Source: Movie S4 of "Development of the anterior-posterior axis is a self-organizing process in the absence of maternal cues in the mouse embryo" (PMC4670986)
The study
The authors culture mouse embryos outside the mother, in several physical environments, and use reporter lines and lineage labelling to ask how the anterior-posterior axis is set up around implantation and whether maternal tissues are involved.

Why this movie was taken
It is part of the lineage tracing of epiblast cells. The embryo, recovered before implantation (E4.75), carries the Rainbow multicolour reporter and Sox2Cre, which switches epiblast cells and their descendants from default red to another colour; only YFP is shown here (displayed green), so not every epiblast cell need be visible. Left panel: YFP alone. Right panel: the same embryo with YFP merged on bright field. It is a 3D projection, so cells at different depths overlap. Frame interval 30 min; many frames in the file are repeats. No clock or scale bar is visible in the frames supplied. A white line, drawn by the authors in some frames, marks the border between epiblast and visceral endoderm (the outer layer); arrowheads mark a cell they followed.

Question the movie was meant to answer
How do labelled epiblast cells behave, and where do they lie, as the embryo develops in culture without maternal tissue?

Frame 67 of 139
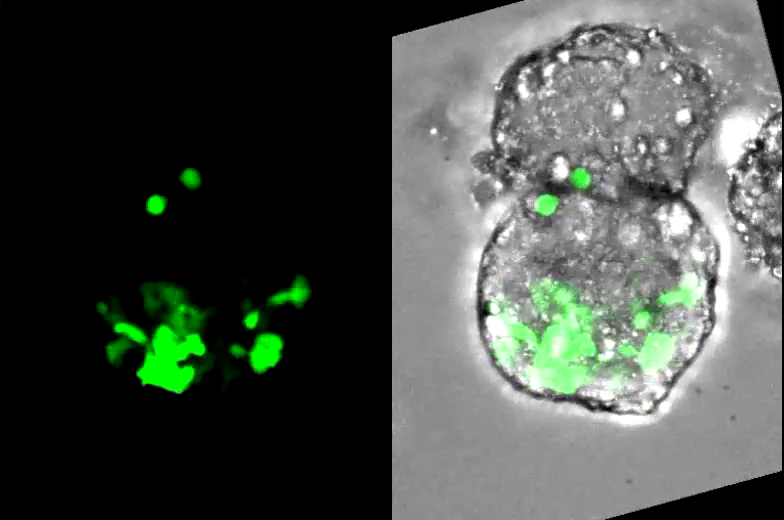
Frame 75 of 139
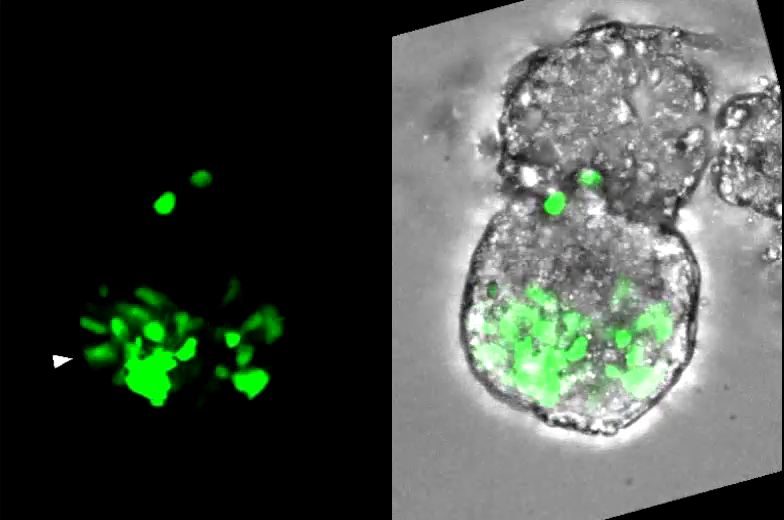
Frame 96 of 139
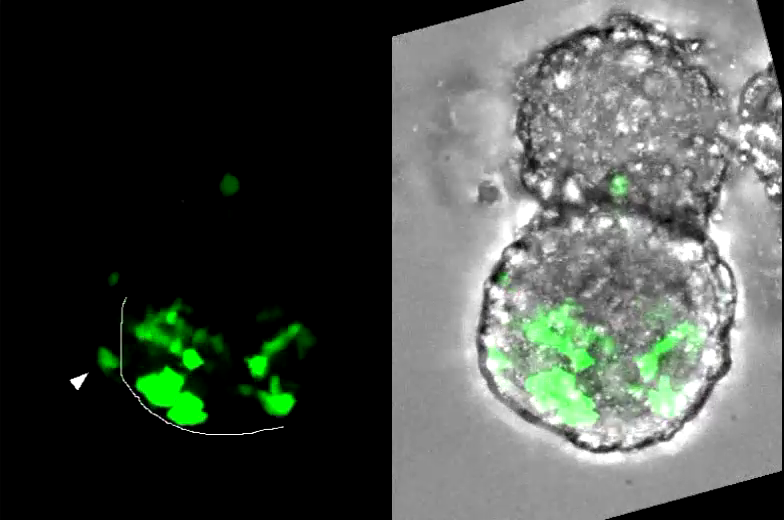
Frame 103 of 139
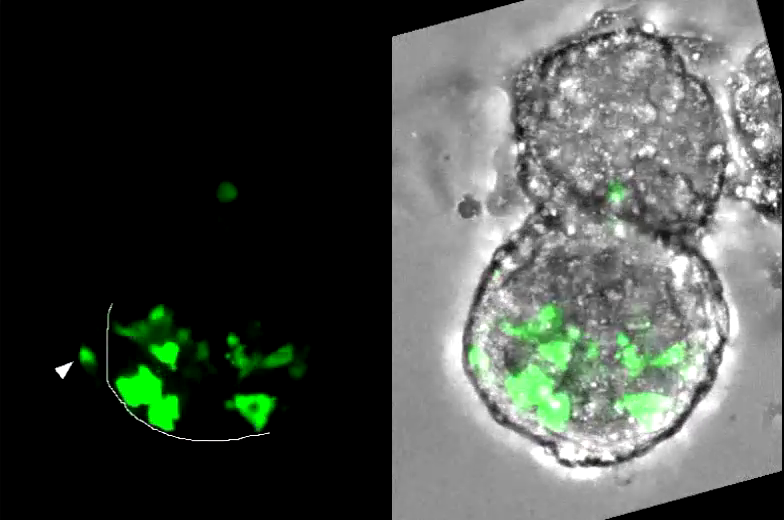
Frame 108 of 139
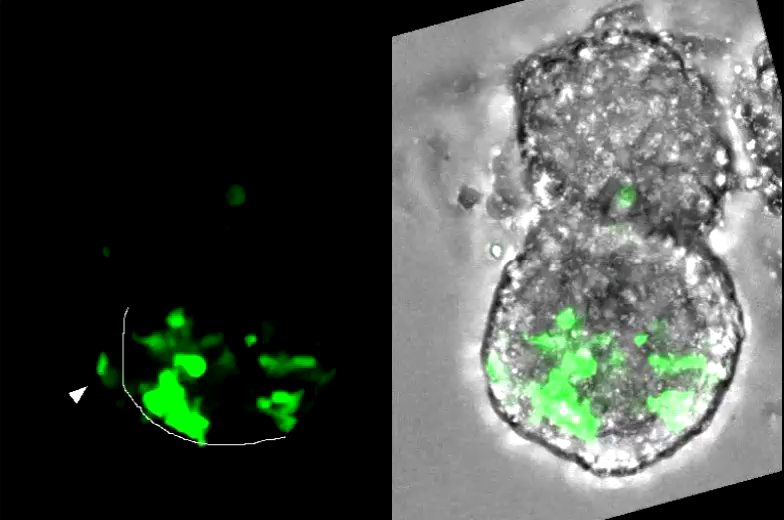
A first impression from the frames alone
One epiblast-derived cell ends outside the epiblast border, apparently left behind as the epiblast edge draws inward. Seen: the cell is inside the drawn border at 79, straddles it at 87, and is outside by 91-96. Its outer end stays near the embryo's surface while labelled neighbours and the border move inward. Its inner end shortens further by 103. Known: the basement membrane breach model expects epiblast cells to push outward through gaps. Inference: local epiblast retraction, or thickening of the outer layer, could strand a basally attached cell without active migration. The border is one hand-placed shape, so its shift alone is weak evidence.

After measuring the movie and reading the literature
Embryo cell changes layers by shortening its inside
In one cultured mouse embryo, one cell of the inner layer ended up at the outer edge mainly because its inner end drew outward while its outer end stayed just under the surface; whether its neighbours also pulled away, and what drove the change, cannot be settled from this film.

What could not be tested comes first: there are no single optical sections, no membrane or basement membrane marker, and only one followed cell. Cause and final layer are therefore inferred.

The epiblast is the inner epithelium of the egg cylinder and the visceral endoderm its covering, with basement membrane between. The paper says that single epiblast cells sometimes cross, and this movie is its example. The first reader asked whether the cell moved out or was left behind as the epiblast edge drew inward.

I traced the embryo rim at each distinct time point and measured the depth of both ends of the cell. In 11 of 11 time points from 75 to 115 the outer end lies within 8 px of the rim. The inner end comes outward from 41-44 to 17 px. The cell loses more than half its radial span, separates from the labelled mass, spreads along the surface and appears as two bodies by 111. Against a strictly fixed outer end, it moves out by up to 6 px between 91 and 108, and dimming may add to the shortening. An earlier crossing is possible, as the outer end was already near the rim at 55-72.

A retreating epiblast is not established. The drawn border is one rigid shape slid about; its depth at the cell goes from 10 to 30 px between 79 and 96 while distally it does not follow, so part of the crossing is in the drawing. Labelled neighbours at the left and distally do end deeper, which favours the first reader. But the upper-left change is one labelled bar vanishing between 84 and 87, and the right flank does not retreat. The bright outer band on the left flank stays 18-26 px thick from 55 on, so thickening there is not supported.

My best account is transmigration mainly by withdrawal of the inner end, with the outer foot nearly still. That the inner end was an apical attachment is untested. Two bars join at 84, so identity there is ambiguous, and other early epiblast ends also lie 7-11 px from the rim.

Fig. 1L and Fig. S5 show the event without measuring cell ends. The nearest behaviour I opened besides the source is basal delamination of crowded epiblast cells (PMC7616279), in spheroids and at the streak. Hiramatsu 2013 could not be read. The deciding test is optical sections with membrane and laminin labels, following both ends of several crossing cells.

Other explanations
1. Epiblast edge draws inward and strands the cell (first reader; about 15%). For: left and distal labelled neighbours become deeper, right does not, and the cell's outer end hardly moves. Against: the upper-left change is one bar disappearing, labels are sparse, and the left-flank bright band is constant. Not excluded.
2. Outer layer thickens and leaves the cell outside (about 5% on this flank). Against: constant left-flank band. The distal band may thicken (15-33 px at 55-75, 27-37 px at 91-139) but that measure is noisy.
3. Active outward push through a basement membrane gap (about 15%). For: median depth falls and the outer end moves out up to 6 px at 91-108. Against: the main change is at the inner end. A crossing before 75 is not excluded, since the outer end was already near the rim. No basement membrane marker.
4. Projection, rotation or swap with the neighbouring bar (about 5% for the whole event, more for its timing). Against: the cell stays on the outline, where cells in front or behind cannot project, and is followed over many time points. The swap at 79-84 is not excluded.
5. Drawn border: explains part of the apparent crossing, not the cell's shortening and separation.

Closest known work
Nearest opened: PMC4670986 (source): same event and embryo. What is left as new is only the description of which end moves, in 1 cell.
PMC7616279 (opened in passages): crowding makes epiblast cells lose lumen contact and delaminate basally in 3D culture and at the streak, needing a degraded basement membrane. Similar behaviour, but in spheroids or at gastrulation and toward Brachyury expression, not into visceral endoderm before gastrulation.
PMC5686177 (opened in passages): no Oct3/4 or Sox2 positive cells in the DVE region; about DVE origin, not crossing.
PMC4216468 (opened in passages): review; Epi-VE squamous, distal cells columnar, double basement membrane between layers.
PMC10476174, PMC9751397, PMC13046470 (opened in passages): no matching description in the passages read.
Hiramatsu et al. 2013, Dev Cell: not found in an open copy, not read. The source says it reported epiblast transmigration under mechanical stress. Since it is unread, it may already describe the cell-end behaviour.

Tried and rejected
A threshold-based rim trace failed, jumping into labelled or bright regions; replaced by a minimum-path trace. Straightened views looked like outer-layer thickening by eye; measuring with green pixels excluded showed none on the left flank, so this was dropped there. That measure is noisy distally and was not validated on a known thickening. Inner-end values at 55-72 were not used, because the boxes cut the cell where it joins neighbours. A general inward retreat of the epiblast was not accepted: right flank flat, upper-left change a single step. No scale bar, so no micrometres. The other movies have no epiblast label.

